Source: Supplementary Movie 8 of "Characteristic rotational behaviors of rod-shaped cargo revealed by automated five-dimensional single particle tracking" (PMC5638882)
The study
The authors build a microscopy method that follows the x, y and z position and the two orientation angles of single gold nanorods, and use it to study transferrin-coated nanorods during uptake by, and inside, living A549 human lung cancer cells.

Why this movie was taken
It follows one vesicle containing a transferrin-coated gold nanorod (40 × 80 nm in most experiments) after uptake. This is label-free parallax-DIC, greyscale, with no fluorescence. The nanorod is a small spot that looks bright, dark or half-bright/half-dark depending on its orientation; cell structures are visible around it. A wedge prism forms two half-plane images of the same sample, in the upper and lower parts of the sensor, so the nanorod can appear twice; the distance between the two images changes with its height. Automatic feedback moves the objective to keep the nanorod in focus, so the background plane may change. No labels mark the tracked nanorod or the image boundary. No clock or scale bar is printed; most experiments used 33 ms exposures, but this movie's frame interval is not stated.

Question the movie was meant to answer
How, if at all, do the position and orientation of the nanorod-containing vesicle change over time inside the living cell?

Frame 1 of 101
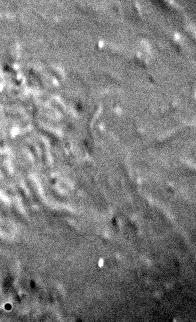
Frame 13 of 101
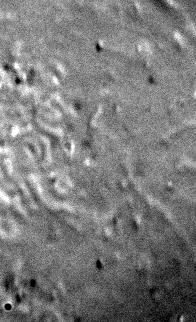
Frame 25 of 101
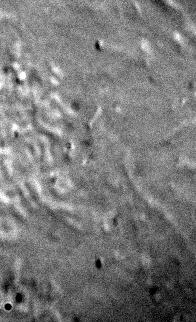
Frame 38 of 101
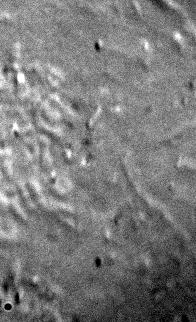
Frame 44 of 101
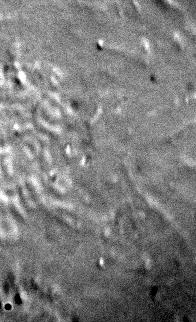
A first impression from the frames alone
The parked rod's turning slows into longer and longer dwells before the vesicle leaves. In the frames, the second image swaps contrast seven times in the first twelve steps, then stays mainly dark from about 24 to 42, then both images stay bright from 45 to 53, and travel starts around 58-62. The background describes flicker by orientation but not an ordered loss of rotational freedom before departure. Inference: the vesicle may go from loosely held to firmly held, through more transferrin-receptor bonds inside the lumen or more motors or tethers outside, so rotational arrest could be an early sign of motor engagement. It is one event, the order may be chance, a slow focus shift overlaps frames 37-53, and unseen fast flips could mimic dwells.

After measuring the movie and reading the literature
Nanorod flicker pauses, but resumes before departure
In one recording a gold rod inside a vesicle flickers, holds a bright orientation for about half a second, then flickers again just before the vesicle travels, and the source paper already plots this as a turn between tracks.

The question was whether a vesicle carrying a gold nanorod loses its freedom to turn step by step before it leaves. This rests on one event. The tests that would settle it (unclipped angle fits, faster imaging, many vesicles, motor inhibition) cannot be run on these files, and the repeat test came out against it: 0 of 3 other tracked movies show progressive slowing up to departure.

I followed both images of the rod through all 101 frames. Part of the reader's sequence is there. The lower image flips 6 times in the first 11 steps, 4 times in 17 steps during frames 25-42, and not at all in 45-53. But it flickers again at 54-58, before lateral travel. Run lengths do not grow significantly in order (p = 0.18 and 0.12), and an 11-frame run occurs in 28% of simulations with unchanging flip rates. In favour, step size declines, marginally under block permutation (p = 0.04 and 0.07), and 45-53 is the quietest window in three movies. That flatness is exaggerated by clipping at 255; the published trace rises to 1.17 and falls.

Two premises also fail. The dark stretch is not shared: the upper image changes sign six times in 25-42. And the vesicle was not parked: the paper's height trace shows it sinking by roughly 300 nm and returning.

In Movie 11 flipping stays brisk until departure, and the long quiet run comes at and after it. Movie 12 shows no clear slowing in its pause, labelled 'paused with rotation' by the authors. Movie 10 does have a long quiet spell before travel, with contrast changes returning about when transport starts. The paper shows this in Supplementary Fig. 11 and treats it as endocytosis, and Fig. 3 shows quiet-then-active rotation at the membrane. So Movie 10 supports a quiet spell followed by release, not arrest up to departure.

The paper describes this recording as track search, vertical trip, a big turn during a pause, then lateral transport. My reading keeps only what is seen: intermittent flipping and one sustained bright episode at that pause. A directed turn, track switching, motors and bonds in the lumen are inferences, untested here. The nearest other paper opened reports Markovian switching between two rotational modes before endosome movement resumes (PMC11304332).

What is left as new is a one-event decline in step size up to frame 53. The rest is ordinary and already plotted, and does not support rotational arrest as an early sign of departure.

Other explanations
1. Progressive tethering or motor engagement freezes the rod before departure. For: mean step 96, 65, 30, 4; block-permuted p 0.04 and 0.07. Against: flicker at 54-58; run order not significant; 0 of 3 other movies slow progressively. About 8%. Mechanism untested.
2. Chance in a constant-rate two-state process. For: longest run p 0.28 and 0.13; halves p about 0.12; longer agreeing runs in Movies 11 and 12. Against: 45-53 is the quietest of all windows in three movies and the step-size trend is nominally significant. About 17%.
3. Imaging effect (clipping, refocusing, height-dependent contrast). For: pixels at 255, the two images disagree while the vesicle moves in z, and the background shifts up to about 2 px from about frame 43. Against: fixed spots are steady and the published unclipped trace also shows the bright episode. About 10% as the whole explanation.

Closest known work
PMC5638882 (opened; the source, nearest): same recording, with the bright episode plotted and read as a big turn at track switching, and a quiet-then-active order reported for endocytosis; it does not claim gradual arrest before lateral transport. PMC11304332 (opened, passages): endosomes carrying gold nanorods turn in discontinuous steps in pauses and runs, with Markovian switching between two rotational modes during tug-of-war before movement resumes; same question with more data; the passages read do not describe a monotonic arrest. PMC12937800 (abstract only): pauses are active, motor-driven states; translation. PMC9767927 (abstract only): kinesin-coated nanorods rotate while moving in vitro. The earlier axonal-transport paper from this group was not found by the search. Left as new: at most a one-event decline in step size up to frame 53, not established.

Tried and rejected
Shuffled run order; first against second half; constant-rate two-state simulation; |step| against time with simple and block-8 permutation; 58-frame windows of Movie 11 as a reference (lower: 0% as negative as the main movie, upper: 7%; this favours the claim for the lower image, but windows overlap and the two tracks diverge after about frame 130); quietest-window and agreeing-run comparisons across three movies (those from Movie 11 near frames 45-70 precede the divergence). Movie 10 tracked, lost at about frame 133, and its halo and clipping make it a coarse test. Checked repeated frames, fixed spots, background shift, clipping. Parallax distance alone was not used for height because the objective follows the rod. No angle fit was attempted on clipped 8-bit frames.

